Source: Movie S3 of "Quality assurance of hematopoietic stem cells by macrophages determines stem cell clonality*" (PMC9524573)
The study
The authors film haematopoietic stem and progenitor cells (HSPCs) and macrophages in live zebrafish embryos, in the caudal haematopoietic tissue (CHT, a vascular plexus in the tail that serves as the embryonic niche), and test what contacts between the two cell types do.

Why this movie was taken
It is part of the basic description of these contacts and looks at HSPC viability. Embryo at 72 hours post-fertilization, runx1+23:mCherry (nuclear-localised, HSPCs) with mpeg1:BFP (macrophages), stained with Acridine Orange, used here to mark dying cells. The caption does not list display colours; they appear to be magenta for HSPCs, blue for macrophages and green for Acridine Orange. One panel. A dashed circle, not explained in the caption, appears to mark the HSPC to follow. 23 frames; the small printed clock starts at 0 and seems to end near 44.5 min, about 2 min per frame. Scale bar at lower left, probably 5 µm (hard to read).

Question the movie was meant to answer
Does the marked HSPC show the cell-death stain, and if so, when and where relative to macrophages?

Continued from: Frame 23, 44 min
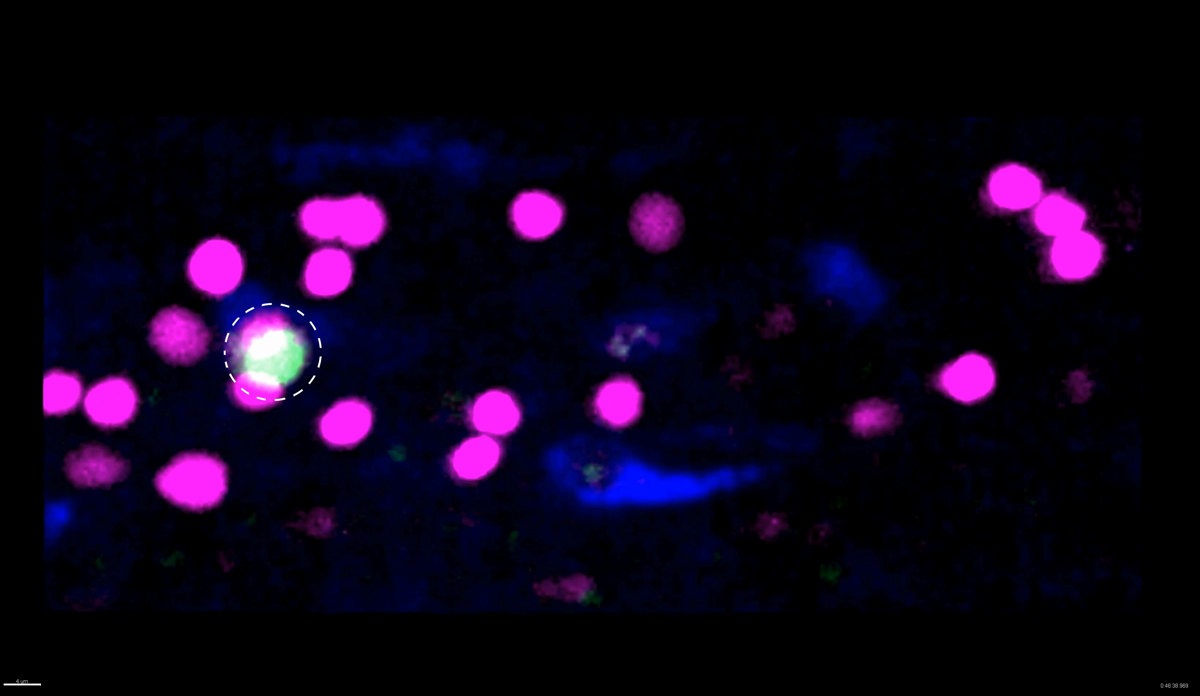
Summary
In the caudal haematopoietic tissue, HSPCs lodge and move among patrolling macrophages, which can inspect them and clear failing cells. At 0 min the marked HSPC has dim, mottled runx1 mCherry with only very faint Acridine Orange speckle. It meets one macrophage by 4 min, draws out a tail from 6 min, then travels about 17 µm past stationary HSPCs by 14 min, with the first macrophage stretching after it, and rounds up by 16 min beside a second macrophage that already contains mCherry material. The second macrophage spreads onto the HSPC from 18 min and borders about four fifths of its outline by 20 min; stain then rises sharply by 22 min (clock about 23) and fills a round body by 26 min (clock about 30, after a double time step). That body is wider than the earlier nucleus, neither shrunken nor fragmented. The pair then moves about 16 µm past other HSPCs by 32 min (clock about 36) and partly reverses by 38 min (clock about 42). At the last frame (clock nearly 49) the body is still stained, unfragmented and mCherry-positive, so clearance is incomplete. Most other HSPCs stay bright and unstained, while stained cargo in other macrophages fades, apparently as it is digested.

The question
Yes, the marked HSPC becomes strongly stained, inside a macrophage's wrapping. It shows only very faint speckle at 0 min, almost none from 6 to 12 min, faint speckle again from 14 min, a bright patch at 22 min (clock about 23) and staining throughout from 26 min (clock about 30) to the end. Strong staining therefore follows contact with the second macrophage, at about 16 min, and extensive wrapping by 20 min. The movie answers when and where clearly. It supports the view that strong staining comes with engulfment, but does not show a sealed phagosome. It answers only partly whether the cell was already dying: one cell, projected signal, no macrophage-free comparison and possible stain uptake in an acidifying phagosome leave cause open. In live worms, Acridine Orange labels mainly corpses already internalised (PMC10153301), so the rise may partly report uptake itself. Identity through the fast move between 12 and 14 min rests largely on the circle.

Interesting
1. The marked HSPC is dim, mottled and faintly speckled with stain at 0 min, well before strong staining. This may be early damage, because a similarly dim HSPC nearby never shows stain, but the speckle is weak and comes and goes. Confidence is low. Test by imaging caspase and phosphatidylserine reporters before contact, with and without macrophages.

2. The second macrophage leaves two HSPCs intact, then holds the marked one, which could reflect selection by surface signals; in this niche, surface calreticulin draws macrophages and HSPC stress favours full engulfment (PMC12012832). Confidence is moderate for differing outcomes, low for selection. Test by scoring many contacts and blocking candidate "eat-me" signals, such as phosphatidylserine or calreticulin.

3. The macrophage beside the cluster forms a large cavity with little stain at its rim by 20 to 22 min, and stain lies inside it by 26 min (clock about 30). It may have engulfed an unlabelled cell that later became stainable, or the phagosome acidified. Confidence is moderate for a phagosome, low for its contents. Test with membrane and pH reporters, unlabelled-cell markers and full z-stacks.

